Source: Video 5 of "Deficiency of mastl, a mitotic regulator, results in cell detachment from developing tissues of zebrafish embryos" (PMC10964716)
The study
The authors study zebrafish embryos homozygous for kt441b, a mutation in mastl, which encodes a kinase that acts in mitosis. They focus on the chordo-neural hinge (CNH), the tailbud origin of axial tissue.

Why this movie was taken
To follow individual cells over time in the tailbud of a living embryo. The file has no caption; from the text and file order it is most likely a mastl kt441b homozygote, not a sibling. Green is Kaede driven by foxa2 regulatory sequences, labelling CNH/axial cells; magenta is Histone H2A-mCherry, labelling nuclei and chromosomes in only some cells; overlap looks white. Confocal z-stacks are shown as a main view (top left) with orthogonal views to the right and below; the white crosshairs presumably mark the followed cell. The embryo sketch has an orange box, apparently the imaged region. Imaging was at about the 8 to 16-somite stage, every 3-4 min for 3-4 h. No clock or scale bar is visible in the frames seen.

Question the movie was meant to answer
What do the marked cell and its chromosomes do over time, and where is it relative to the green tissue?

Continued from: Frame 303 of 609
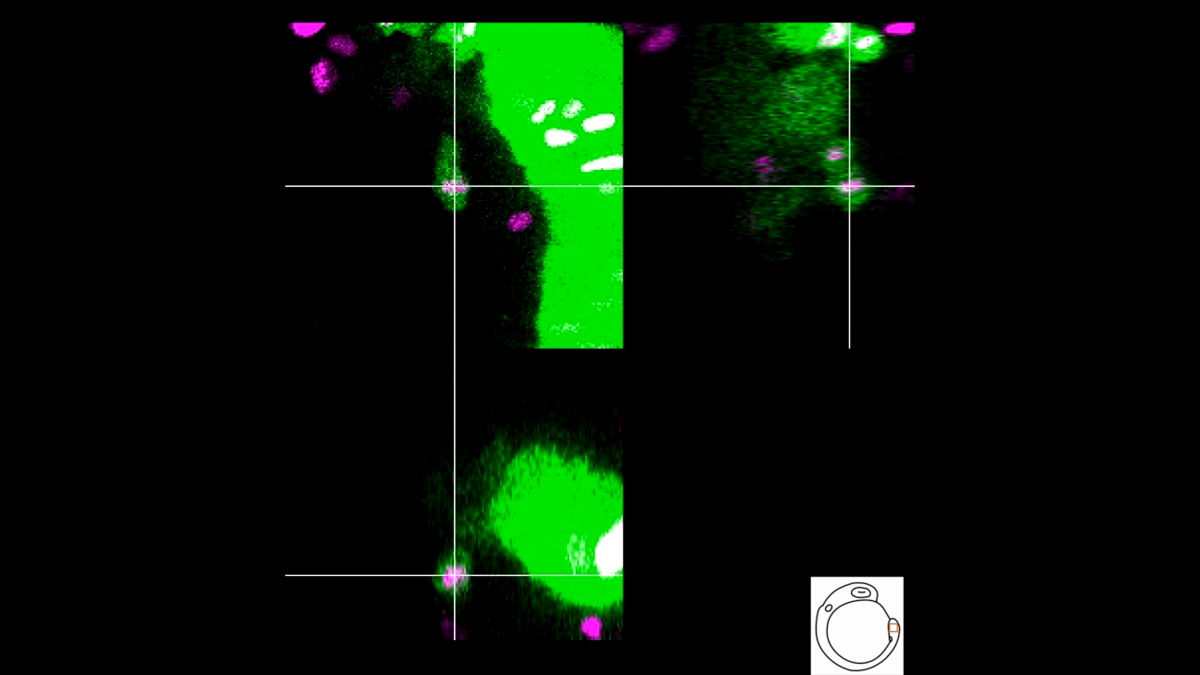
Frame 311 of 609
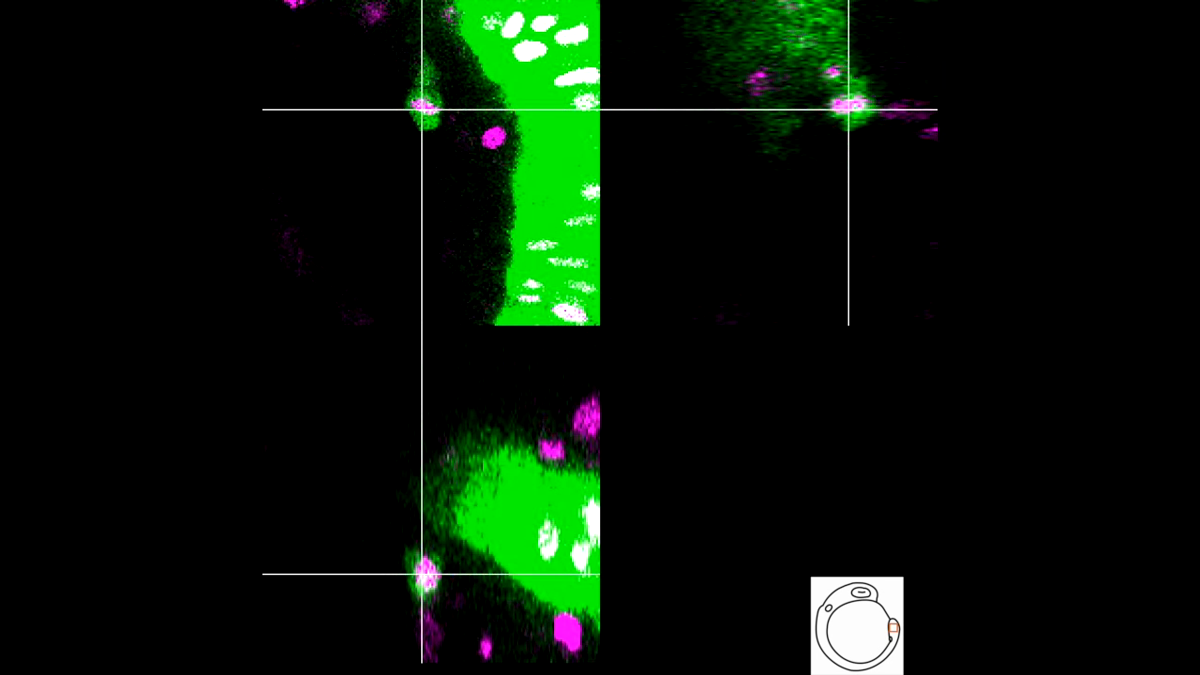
The followed daughter partly rounds up over what is probably one image step, about 3 to 4 minutes. Its main body becomes rounder and the lobe toward its sister thins to a weak Kaede tail. The chromatin forms a slanted bar with Kaede-positive cytoplasm on both faces; it is also a bar in the side view, but broader in the lower view, so it is probably disc-shaped. Because the cell has already divided, and the bar lies across the axis linking the daughters, this is more likely a compact set left by telophase than a new metaphase plate. Depth blur could exaggerate the shape. Chromatin is brighter here and in neighbouring nuclei, so brightness alone does not show new condensation.

The sister's chromatin stays at nearly the same distance, with Kaede still between the two. The approach seen last time has paused, supporting contact or a cytoplasmic link but not fusion. The gap to the axial core is essentially unchanged, so the cell remains isolated.

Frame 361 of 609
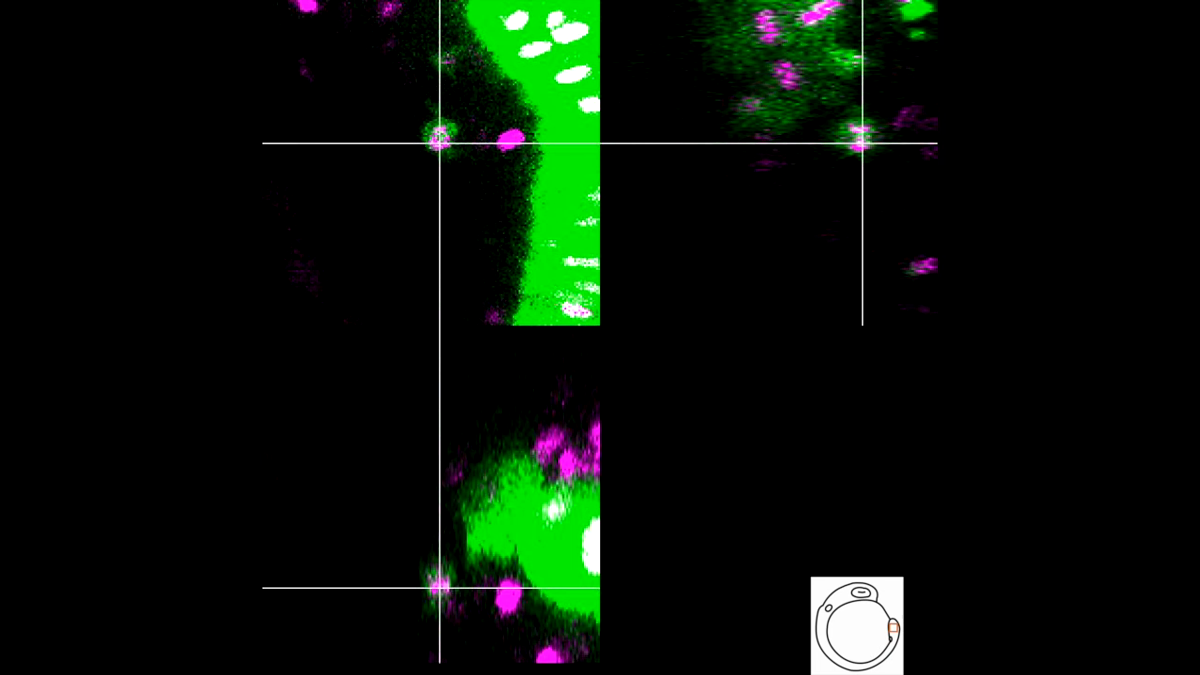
The followed daughter's chromatin opens out near the end of these 15 to 20 minutes, probably as its nucleus re-forms after mitosis. The compact bar holds for more than half the interval, then becomes uneven, with two touching lumps in the lower view. At the last step its area in the main view grows by more than half and it becomes rounder, as patches around a darker centre within a thin, speckled Kaede rim. Neighbouring nuclei do not enlarge in the same way, so a general change in signal is unlikely, although the section may have shifted within the cell. A lobed nucleus, as unevenly gathered chromosomes can leave, would give such patches; early apoptotic fragmentation is possible but nothing disperses. From the split to this step, compaction lasted roughly 30 to 45 minutes, which is long for exit from mitosis.

The sister moves off again: the distance between the two chromatin masses roughly doubles in the side view, and the lobe toward it thins and disappears. Their contact was temporary, or a remaining bridge has broken.

The followed daughter also slips along the flank until it lies level with the nearby Kaede-negative nucleus, still separated from the axial core.

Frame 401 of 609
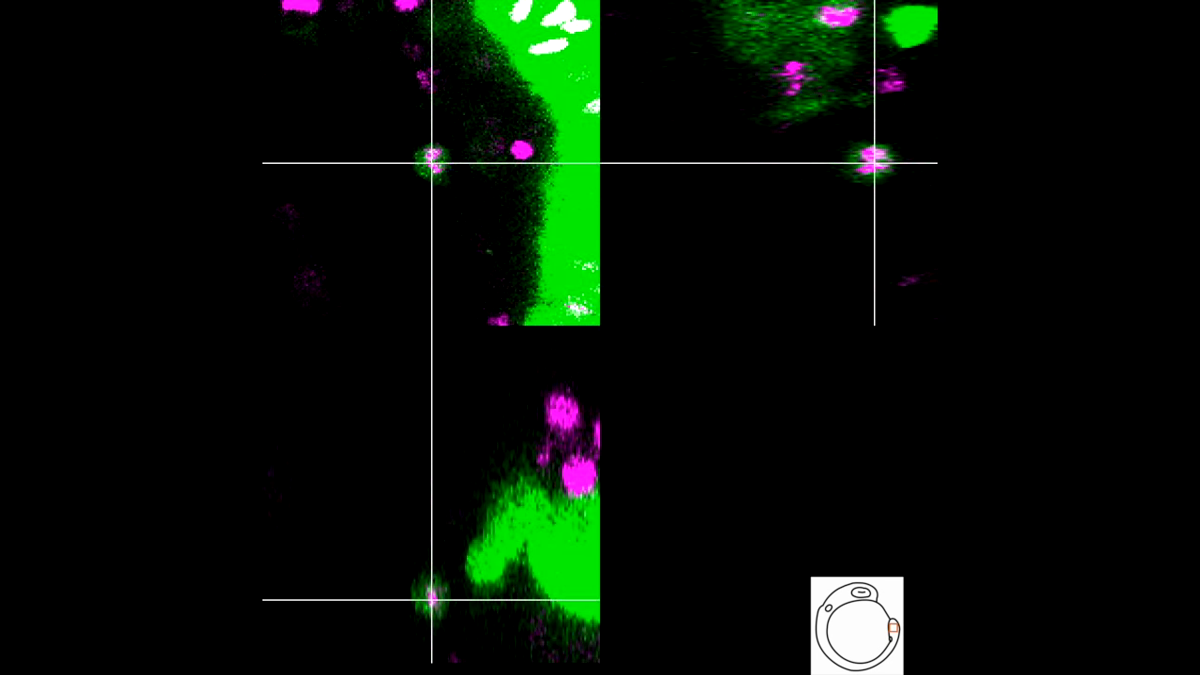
The followed daughter changes shape over about 12 to 16 minutes without dividing again. From its rounded state it pushes out a Kaede-positive lobe away from the axial core, becomes stretched, then retracts and ends as a small round body. Such reversible protrusion fits a weakly motile or blebbing cell; death is unlikely, since nothing disperses as debris.

Its chromatin forms an uneven clump midway, then looks two-lobed within a single Kaede rim. The lobes are close and ragged and the cytoplasm stays single, so a lobed nucleus left by imperfect chromosome segregation fits better than a second anaphase so soon after division.

In the lower view a strong Kaede flap tapers almost to the cell, perhaps touching it, but by the end a clear gap separates them. The cell slips past the Kaede-negative nucleus and lies farther from the core, more isolated. Its sister drifts the other way, toward the axial border, before fading from the section, so the two daughters now part company.

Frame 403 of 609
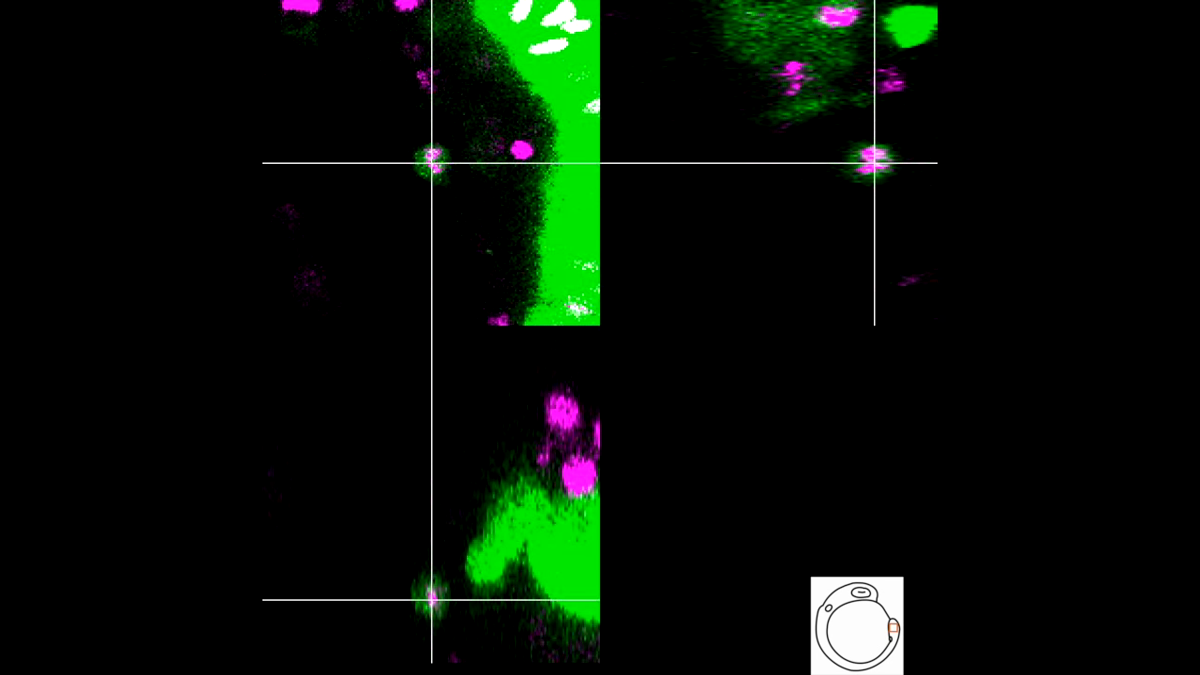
The followed daughter does not visibly change: it is still a small round body with a Kaede-positive rim around two close, ragged chromatin lobes, separated from the axial core by the same clear gap. The neighbouring nuclei and the axial border are also unchanged down to fine detail, so this is almost certainly the same image step shown again, with no biological time passing.

The unchanged spacing of the lobes therefore says nothing about whether the two-lobed state is stable. A lobed nucleus in a cell that has recently divided is the likeliest reading, and early fragmentation remains possible. The next true time step should help: regathering would favour one lobed nucleus, and dispersal into smaller pieces would favour death.

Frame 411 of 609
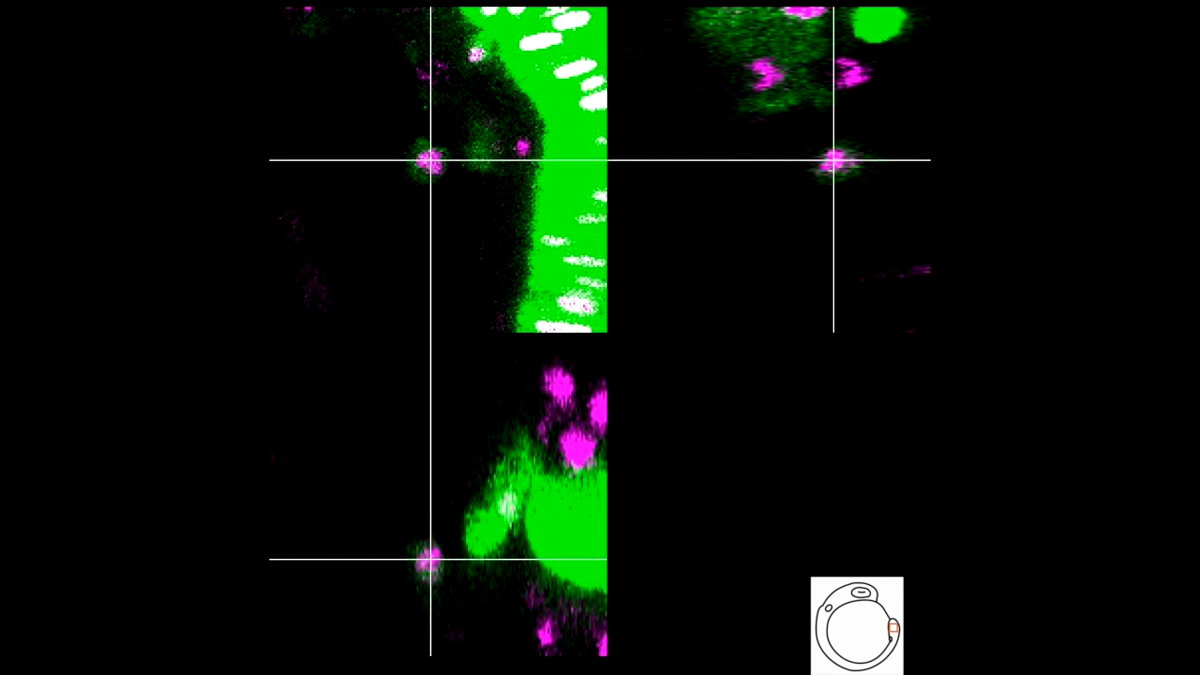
The followed daughter keeps one nucleus: over what is probably one image step, about 3 to 4 minutes, its two chromatin lobes become a single ragged, rounder mass inside a thin Kaede-positive rim. The side view also shows one mass, with no matching set moving away. This argues against both a second division and irreversible fragmentation, and fits one lobed nucleus turning or being cut at a slightly different level. The mass is larger and rounder than the compact bar the daughter carried soon after division, as a nucleus returning to interphase would be.

The cell stays small, round and detached, with a similar sideways gap to the strong Kaede flap in the lower view. That flap now shows a labelled nucleus beside its rounded tip, so it probably includes at least one axial cell body rather than being only a protrusion. More elongated nuclei appear across the axial core, and the Kaede-negative nucleus looks smaller, probably because the section moved in depth.

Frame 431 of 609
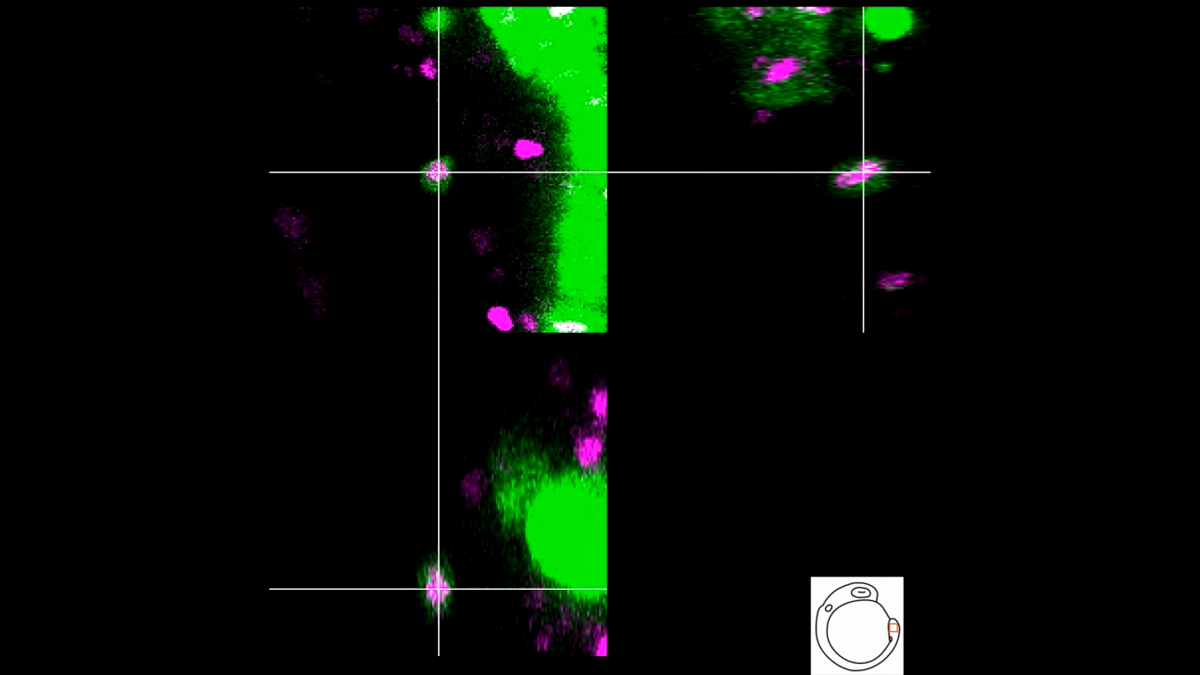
The followed daughter slides in depth around the flank of the axial core while staying small, round in the main view and undivided since its earlier division. Over probably two image steps, about 6 to 8 minutes, it first keeps its depth, then drops to near the core's lower edge. The core itself hardly shifts in the lower view, so the cell has truly moved past it, by crawling or by being carried with surrounding tissue. The elongated axial nuclei disappear mainly because the section follows the cell deeper.

Its chromatin is patchy at first, then a round mass in the main view and a slanted bar in the side view. Kaede stretches along the same axis and no bar shows in the main view, so an elongated nucleus in a stretched cell is likelier than a new chromosome plate. No sister set separates.

The Kaede flap shrinks or leaves the section, leaving the cell more isolated. Another round Kaede-labelled body appears farther along the flank, possibly a second detached axial cell.

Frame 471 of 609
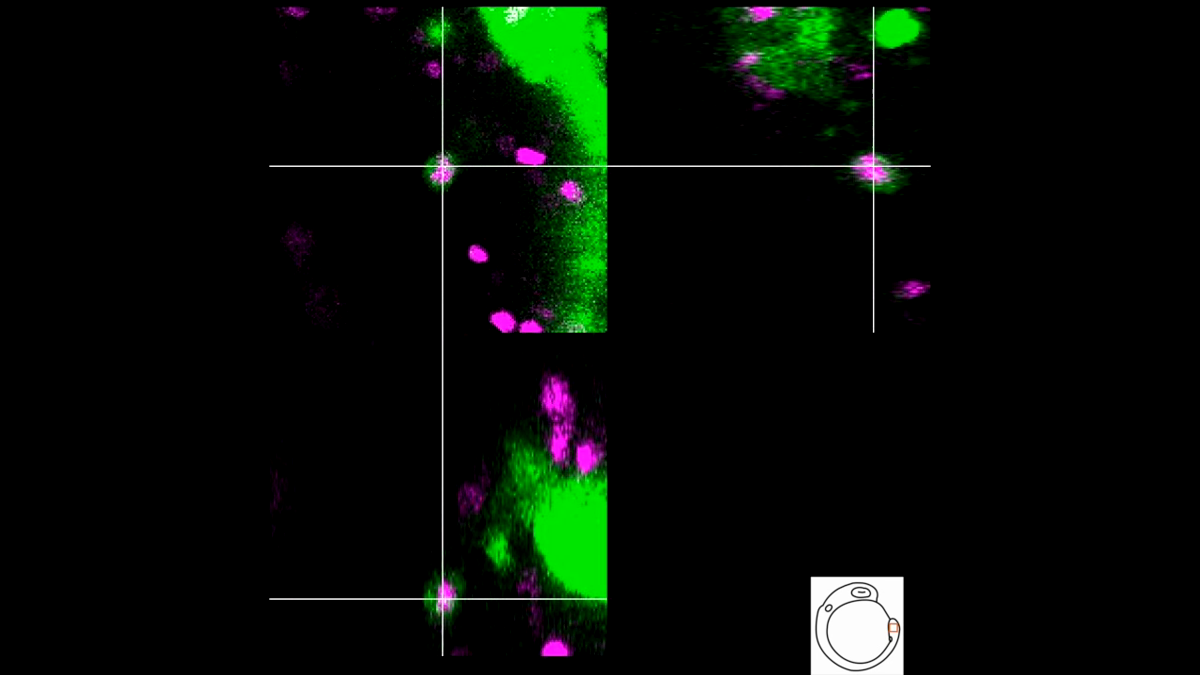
The followed daughter contracts into a compact, rounded body over about 12 to 16 minutes, without dividing again. Its long extension in depth is lost early, and its chromatin shortens with it, passes through a dim, patchy state, then becomes a short, uneven mass that fills much of the cell. In the side view it now tilts the opposite way from the earlier bar, as a nucleus turning or changing shape inside a rounding cell would. No sister set separates and no debris disperses, so interphase with an irregular nucleus fits best.

The cell stays level with the core's lower face, drifting only slightly deeper. Its progress along the flank stops: relative to the Kaede-negative nucleus it stays about level or slips slightly back. The axial border looks weaker mainly because the section now grazes that face, not because Kaede is lost.

A small Kaede-positive body without visible chromatin brightens between core and cell in the lower view. It could be a protrusion, a shed fragment or another detaching axial cell.

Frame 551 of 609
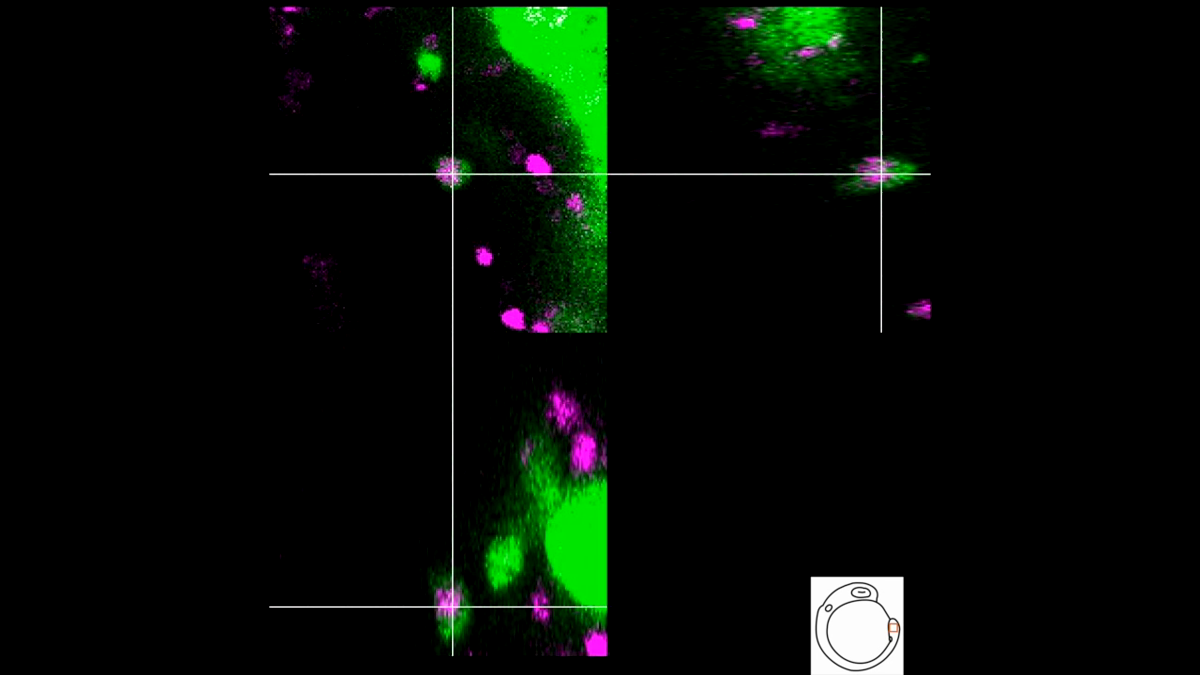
The followed daughter does not divide again for about another 24 to 32 minutes and resumes changing shape. Compact and bright at first, it extends a small Kaede-positive lobe midway, then ends round in the main view but drawn out in depth, with cytoplasm beyond its chromatin. This favours a live, weakly motile or blebbing cell over an inert corpse. Its chromatin is densest early, then becomes a dimmer, patchy, rounded mass, as a decondensed interphase nucleus would be, although a slightly off-centre section also dims it at some steps. No sister sets or dispersing debris appear.

The cell keeps its level and its gap from the core, so its isolation persists without obvious further migration. The Kaede body between them returns at roughly cell size, so a shed fragment now seems less likely; its missing chromatin may simply reflect mosaic H2A labelling. Farther along the flank, another detached Kaede body elongates, rounds up and moves closer to the followed cell, suggesting that detachment is not unique to it.

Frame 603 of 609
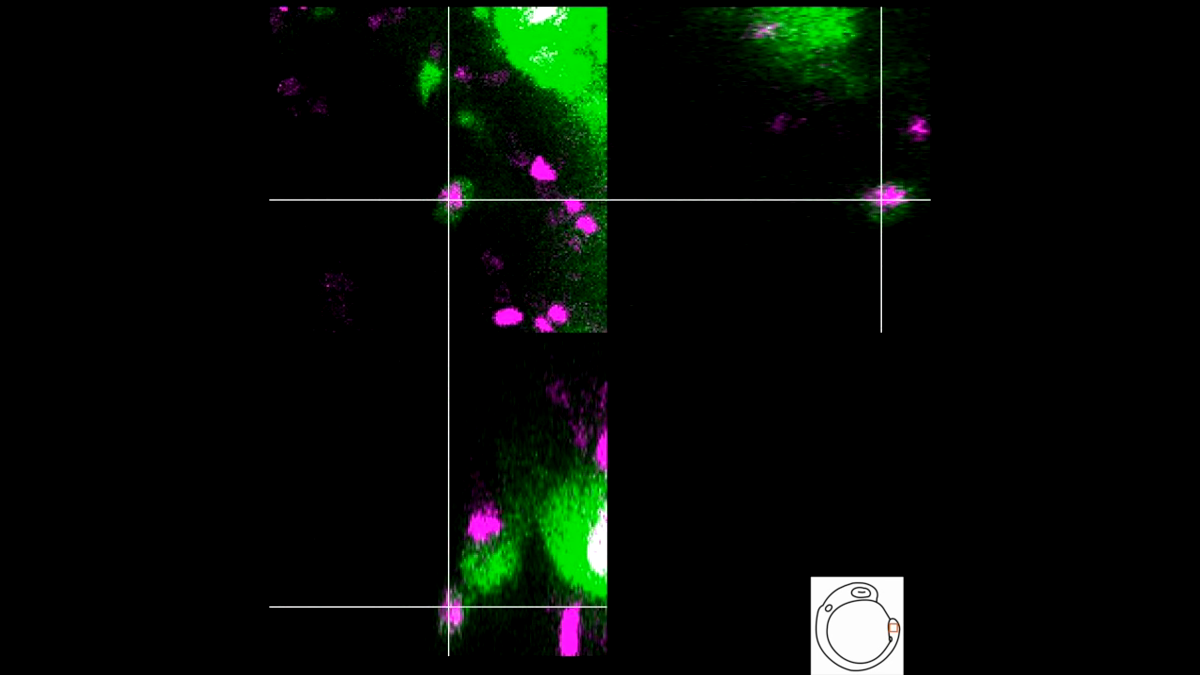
The followed daughter still has not divided again after about 15 to 20 minutes, but it resumes slipping along the flank. It starts roughly level with the nearby Kaede-negative nucleus and ends past it, while that nucleus barely moves, so the cell changes position relative to its neighbours, by crawling or being carried. Its extension in depth retracts early, and a slanted Kaede-positive lobe is present at the end, which again suggests a live cell. The chromatin dims, then brightens into a single oval mass without matched sets separating.

The Kaede body beside it ends closer, nearly touching it in the lower view. A bright chromatin mass now adjoins that body: it may be its nucleus, weakening my idea that it lacks H2A label, or a neighbour exposed as the section moves.

Near the film's end, the daughter survives as a single, weakly Kaede-positive cell beside the axial core and has not rejoined it. More than 1.5 hours after the split it shows neither a second mitosis nor death, so its slow and uneven division was not immediately lethal.

